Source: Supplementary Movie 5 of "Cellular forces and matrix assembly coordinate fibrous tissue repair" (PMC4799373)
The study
The authors embed NIH-3T3 mouse fibroblasts in type I collagen, let them form small 3D tissues suspended between flexible PDMS cantilevers, cut a full-thickness hole in the centre with a microdissection knife, and film how the tissue responds.

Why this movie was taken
The caption says the collagen is fluorescently tagged, to follow the original matrix after wounding. However, the frames seen are greyscale and look like phase contrast, with no separate collagen colour. The file may instead be one of the other 24 h wounding movies (untreated, or with the proliferation inhibitor aphidicolin), so the treatment is uncertain; no treatment is labelled. Single panel: the cut gap is near the centre, and the dark round objects in the lower corners are cantilevers. The printed clock runs from 0.0 to 24.0 h, 49 frames, 30 min apart. Scale bar 100 µm.

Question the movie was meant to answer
How do the gap and the surrounding tissue change over the day after wounding?

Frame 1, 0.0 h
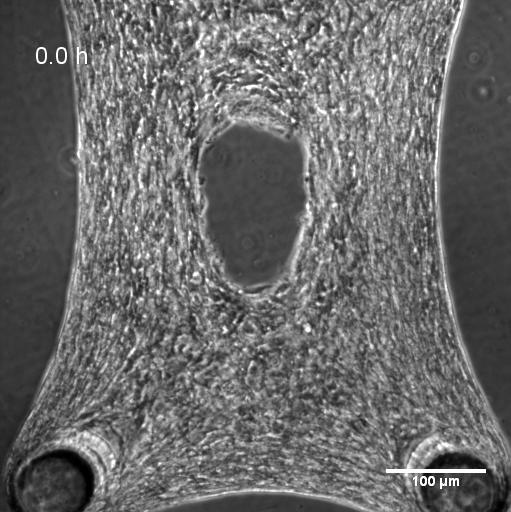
The system is a small connective tissue built by NIH-3T3 fibroblasts, which have compacted a type I collagen gel around flexible cantilevers. In such tissues, fibroblasts grip collagen through integrins and pull on it with actomyosin. The posts resist, so tension builds along the lines between anchors and aligns both cells and fibres. That tension shows here in the inward-curving free edges, swept toward the posts like a loaded sheet, and in the lengthwise streaking of cells in the two flanks; near the lower end, between the posts, the texture is less ordered.

The cut has removed cells and matrix together, leaving a cell-free hole about 110 by 170 µm, with no scaffold visible across it. Its long axis follows the main tension, so the oval probably reflects recoil as well as the shape of the cut. The load must now pass around the hole through the flanks. Cells already lie tangentially along the rim, most clearly as arcs capping the upper end, though one frame cannot show whether they turned after cutting or were compressed by the knife.

The experiment asks whether fibroblasts can close a gap lacking matrix, and whether they do so by contracting, migrating around the rim, laying down new matrix or dividing. Phase contrast shows cells and dense tissue but cannot separate old collagen from new.

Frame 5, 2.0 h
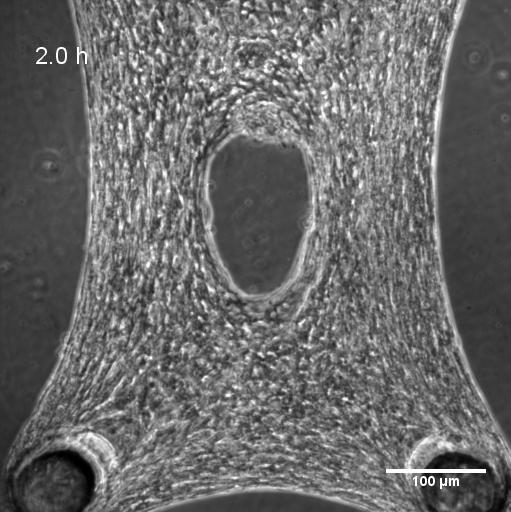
The tissue spends these two hours re-tensioning and tidying the wound rim, with little closure: the hole stays close to 105 µm wide and shortens only from about 167 to 162 µm. The fibroblasts meanwhile contract the surrounding sheet. Both flanks narrow by roughly 5%, and the hole is carried about 10 µm toward the lower posts, which barely move. That shift probably reflects uneven contraction between the two ends after the cut.

Along the sides and lower end, the jagged cut becomes a smooth, continuous band with cells stretched along it. Cells bearing the diverted load probably align with the rim and pull along it, straightening its irregularities. An actomyosin-rich ring could do this, but so could passive tension in the matrix, and actin is not visible here.

The upper rim lags. A fine-grained crescent with few elongated cells thickens there, and the edge remains rough; it may be knife-damaged or slack tissue. No cells or matrix visibly bridge the gap.

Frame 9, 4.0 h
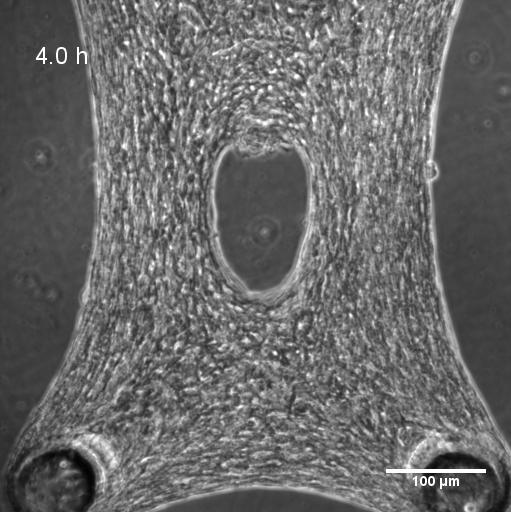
The fibroblasts now begin closing the hole: it narrows from about 102 to 93 µm and shortens from about 159 to 141 µm, losing roughly a fifth of its area at a fairly steady pace. Closure is lopsided. The upper rim advances about 15 µm, the lower rim only about 3 µm, while the posts stay almost still.

The two flanks keep nearly their full width as they move inward, so most of the sheet's further narrowing is taken up by the hole. Cells well behind the side rims travel about as far as the rims themselves, so contraction is probably drawing the flanks inward as a block, rather than single cells crawling into the space. The upper end differs: tissue about 25 µm behind its original edge moves only about 3 µm, so the rim there pulls away from the tissue behind it. Division is unlikely to account for so much in two hours.

The lagging upper crescent is now leading. It thins as elongated cells form tangential arcs close behind it. Slack or knife-damaged tissue may be realigning and stretching forward, or cells may be arriving along the arcs. Nothing bridges the gap yet.

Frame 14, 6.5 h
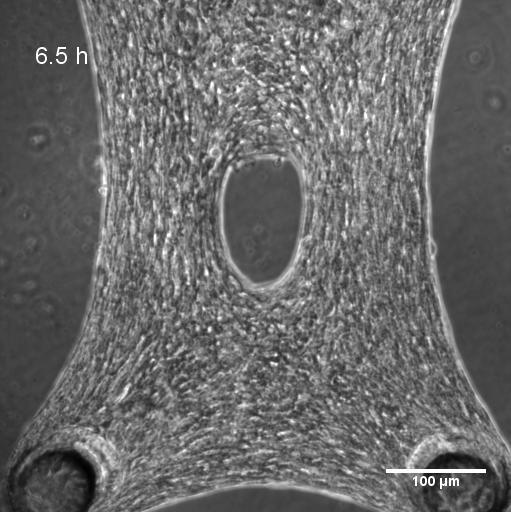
The fibroblasts have now made the wound rim continuous and are closing the hole from all sides. It narrows from about 94 to 78 µm and shortens from about 139 to 124 µm, losing roughly a quarter of its area. The lopsidedness fades: the upper and lower rims each advance about 7-8 µm.

The ragged upper crescent condenses into a taut, nearly straight band, passing through a notched stage around 5 h, with flattened cells running tangentially behind it and a few small bodies still protruding. Cells there probably re-gripped and compacted the loose matrix, so tension can now pass around the whole circumference. An actomyosin ring would fit, but remains unseen.

The hole narrows by about 16 µm but the whole sheet by only about 9 µm, so the flanks gain slightly in width. Inward contraction of the outer edges therefore cannot explain all the closure. Rim tension drawing tissue inward, or cells moving along the rim, probably contributes. The gap stays unbridged.

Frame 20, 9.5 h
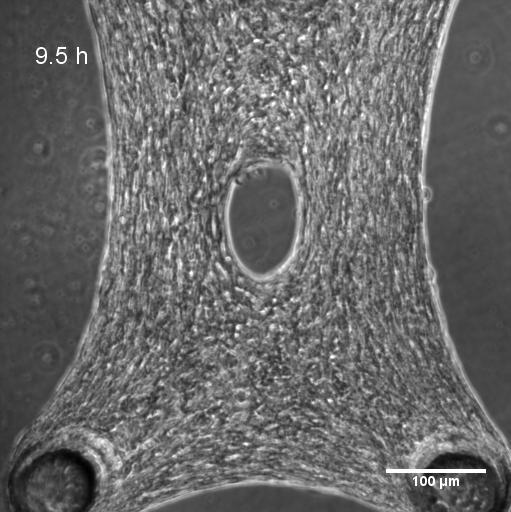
The fibroblasts keep closing the hole by advancing the whole rim inward, at a slightly slower absolute rate. It narrows from about 78 to 68 µm and shortens from about 124 to 108 µm, losing another quarter of its area, now over three hours. The upper and lower rims each advance about 8 µm and the length-to-width ratio barely changes, as expected if the rim is now mechanically continuous.

The sides and ends close differently. The sheet narrows about as much as the hole (10-11 µm), both flanks hold their width, and cells inside the flanks move inward nearly as far as the side rims. Bulk contraction can therefore explain the sideways closure. Tissue lying some tens of micrometres beyond the two ends moves only about 2-3 µm, so the end rims advance away from it. Local stretching toward the rim, cells moving along it, or new tissue added there could fill the difference; phase contrast cannot choose.

Farther above the hole, the tangential arcs give way to shorter, brighter cells with little common direction, leaving flattened cells only close to the rim. Tissue left behind by the advancing end may be losing the tension that aligned it, or cells may be crowding there. Small rounded bodies, possibly damaged cells or debris, remain at the upper rim, but no cells or matrix visibly bridge the gap.

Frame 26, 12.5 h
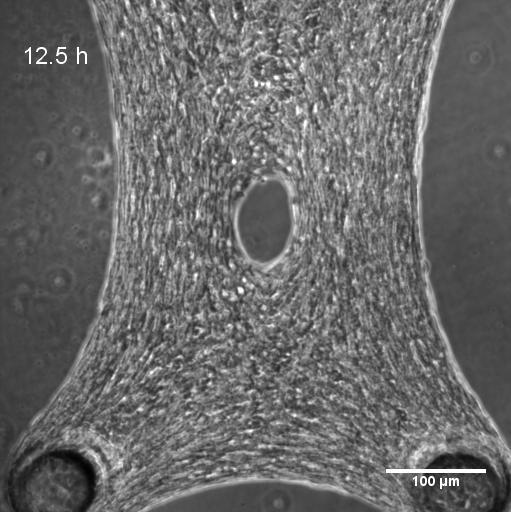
The fibroblasts keep advancing the continuous rim, and closure has not slowed as the hole shrinks. It narrows from about 68 to 55 µm and shortens from about 108 to 84 µm, losing over a third of its area. The upper and lower rims each advance about 11-14 µm, faster than before. Length and width still shrink nearly in proportion, so the oval, which probably reflects the lengthwise tension of the tissue, is largely kept.

The whole sheet narrows by only about 10 µm and the flanks hold their width, so bulk contraction still accounts for most sideways closure. It does not readily explain the advancing ends, which again outrun the tissue behind them; below the hole, that tissue moves only about 2 µm. In other work on this model, fibroblasts migrate into the gap, smooth its edge and fill it with fibronectin-rich provisional matrix (PMC10017124). The same process probably adds tissue at the ends here, alongside rim tension.

The broad tangential arcs above the hole do not return; short, poorly aligned cells occupy the midline there. A few bright, rounded cells lie below the hole; they could be dividing or dying. The small bodies persist at one upper shoulder, where the rim stays irregular, and nothing bridges the gap.

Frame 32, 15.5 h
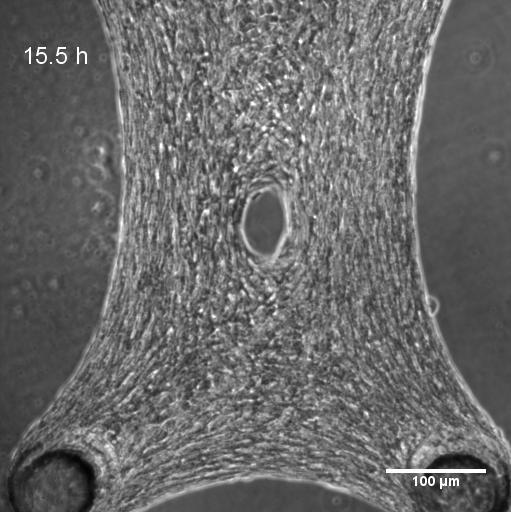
The fibroblasts keep advancing the rim as one continuous edge: the hole narrows from about 55 to 42 µm and shortens from about 84 to 66 µm, losing roughly 40% of its area without an obvious pause. The upper rim advances about 12 µm and the lower about 7 µm, and the hole keeps its oval proportions.

The sheet narrows by about 10 µm and the flanks hold their width, so bulk contraction still explains most sideways closure. At the upper end, nested arcs of elongated cells become clearer just behind the rim from about 14 h, as expected if tangential tension or movement along the rim packs cells there. The lower end gains no such order; shorter, less aligned cells lie close behind its rim, as they do farther from the upper end. This midline tissue, left behind or newly added as the ends advance, is not yet aligned with the flanks.

One bright cell below the hole keeps its appearance to about 14.5 h, probably too long for ordinary mitotic rounding. The upper notch becomes smoother, suggesting that the rim is incorporating its last irregular patch. The gap remains open and unbridged.

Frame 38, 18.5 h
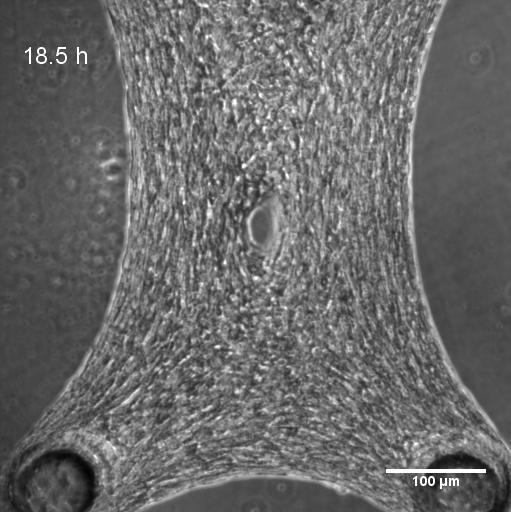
The fibroblasts keep drawing the rim inward, and the hole loses more than half its remaining area: it narrows from about 42 to 26 µm and shortens from about 66 to 46 µm. The upper rim again leads, advancing about 16 µm against 8 µm for the lower rim.

The whole sheet narrows by only about 9 µm, less than the hole, so bulk contraction no longer accounts for all the sideways closure. The flanks together gain several micrometres, as expected if rim tension draws tissue inward or cells move into the margin.

One side of the rim stays sharp, while the opposite side becomes a broad, graded border. Tissue there probably slopes inward at another depth, so closure may be uneven through the thickness; defocus contributes, and the true edge is less certain. Above the hole, shorter, bright cells increasingly replace distinct arcs, perhaps crowding as tissue converges, though focus could mimic this. The centre remains visibly open.

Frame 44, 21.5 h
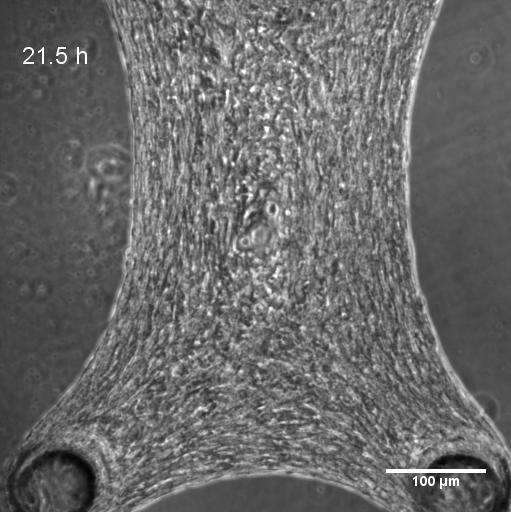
The fibroblasts bring the wound close to closure. The clear opening keeps shrinking, losing roughly a third of its area by 19.5 h, and is only about 15 µm across by 21 h. By 21.5 h only a pale, poorly bounded patch remains, with no sharp-edged lumen.

The upper rim again leads, moving down about 20 µm, while the lower end shifts by only a few micrometres. The blurred side spreads toward the sharp side, supporting the idea of tissue sloping inward at another depth. The last step is therefore probably a lopsided covering, perhaps by a thin layer; one focal plane cannot show whether the full thickness has sealed.

The whole sheet narrows by only about 8 µm, less than the opening loses and slightly more slowly than before, so local rim tension or cells moving into the space must contribute. Tissue beside the upper rim looks dark and creased, probably puckered by convergence. Short, bright cells form a disordered midline seam between the aligned flanks. Two ring-like bodies flank the patch at 21.5 h; they may be rounded cells, dying or dividing, or small residual pockets.

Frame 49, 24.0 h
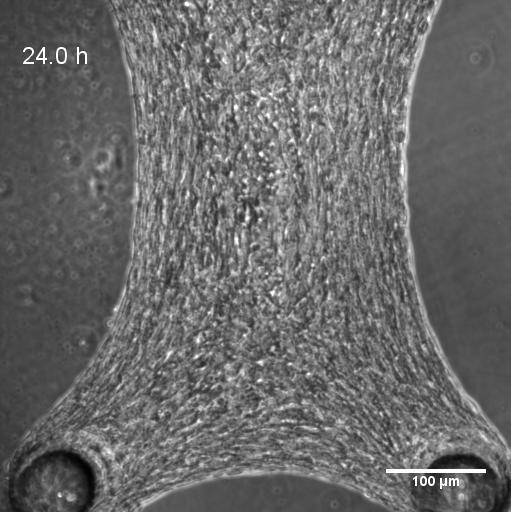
The fibroblasts finish covering the wound and begin to merge the join into the surrounding tissue. The pale patch narrows to a lengthwise sliver by 22.5 h, becomes a faint smooth area by 23.5 h, and carries cell-like texture by 24.0 h. The two ring-like bodies vanish within an hour, so they were transient, though still unidentified.

The dark crease beside the patch stretches lengthwise, then shrinks to a small remnant, as expected if puckered tissue is drawn into line by lengthwise tension. Repair of alignment lags behind closure: short, bright, poorly oriented cells still mark the midline between the streaked flanks.

The sheet narrows by only another 4-5 µm, about 2 µm/h against roughly 3.5 µm/h while the hole was clearly open. Contraction therefore continues without an open gap, as general compaction would, but more weakly. The slowing could mean that the gap no longer yields as the flanks pull in, or simply that the tissue is nearing the limit of its compaction; one tissue cannot separate these. Full-thickness sealing, new matrix and a contribution from division remain unresolved.

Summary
NIH-3T3 fibroblasts grip and pull on collagen held between posts, which keeps the tissue tense and aligned lengthwise. The cut left an empty hole, and the tissue closed it within a day. By 2 h the cells had smoothed much of the rim, with little closure. From about 2-4 h the rim moved inward, and by 6.5 h even its ragged upper end had become a taut band. The hole shrank from about 105 by 165 µm to 55 by 84 µm at 12.5 h and 26 by 46 µm at 18.5 h. It was apparently covered by about 22-23.5 h, and cell-like texture crossed the site at 24.0 h.

The sides and ends closed differently. The sheet narrowed from about 360 to 275 µm, carrying the flanks and the side rims inward together. The two ends advanced well beyond the tissue behind them, so cells or new tissue probably filled in there. Sheet narrowing slowed from about 3.5 to 2 µm/h as the hole closed. Alignment recovered more slowly than continuity: disordered cells still mark the midline at 24.0 h.

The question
The movie answers this partly. It shows clearly that the gap closes, how fast, and that the surrounding tissue contracts throughout (0.0, 4.0, 12.5, 18.5 and 24.0 h). Up to 18.5 h, flank tissue about 25 µm behind the side rims moved inward about three quarters as far as the rims did, so contraction explains most sideways closure. At the upper end, comparable tissue moved about 24 µm while the rim moved about 80 µm; below the hole it made almost no net movement. The ends therefore need local stretching, cell movement or added tissue. Smoothing at 2-6.5 h supports a mechanically continuous rim but does not show an actomyosin ring.

This movie cannot show what fills the site. A companion movie with tagged collagen and stained nuclei suggests an answer: the gap in the original collagen shrinks by only about 40%, mostly in width, while cells fill almost all of it. Other work on this model reports migrating fibroblasts and a fibronectin-rich provisional matrix (PMC10017124). Full-thickness sealing remains unknown, and there is no unwounded control. The treatment is unlabelled; from the contents of the companion movies, this file is probably either the untreated or the aphidicolin movie. A similar single-panel tissue, probably the other of that pair, closes by about 16 h. If so, closure does not require division.

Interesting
1. The rim advances at a nearly constant average speed, about 3 µm/h, from 2 to 18.5 h, although the hole shrinks greatly. Pull from a ring of fixed tension should strengthen as curvature rises, so resistance may rise too, or flank contraction and cell advance may set the pace. Confidence: high for the speed here, low for the cause. Test: cut holes of different sizes, and ablate the rim with a laser to measure recoil.

2. The upper rim travels about 80 µm and the lower about 40 µm, although the upper edge starts ragged and lags. Part of this comes from the tissue itself: the hole shifts about 10 µm toward the lower posts in the first two hours, and tissue above keeps moving down slowly. From 2 h the advances are closer, about 65-70 and 50 µm. Confidence: high for the asymmetry in this sample, low for the cause. Test: repeat with off-centre holes, tracking beads, tagged collagen and post forces.

3. Short, bright, poorly aligned cells persist along the midline after closure, perhaps a weak seam of crowded cells, new matrix and buckled old matrix. Confidence: moderate for the disorder, low for weakness. Test: image actin, nuclei and collagen in 3D for several days, then stretch the tissue to failure.

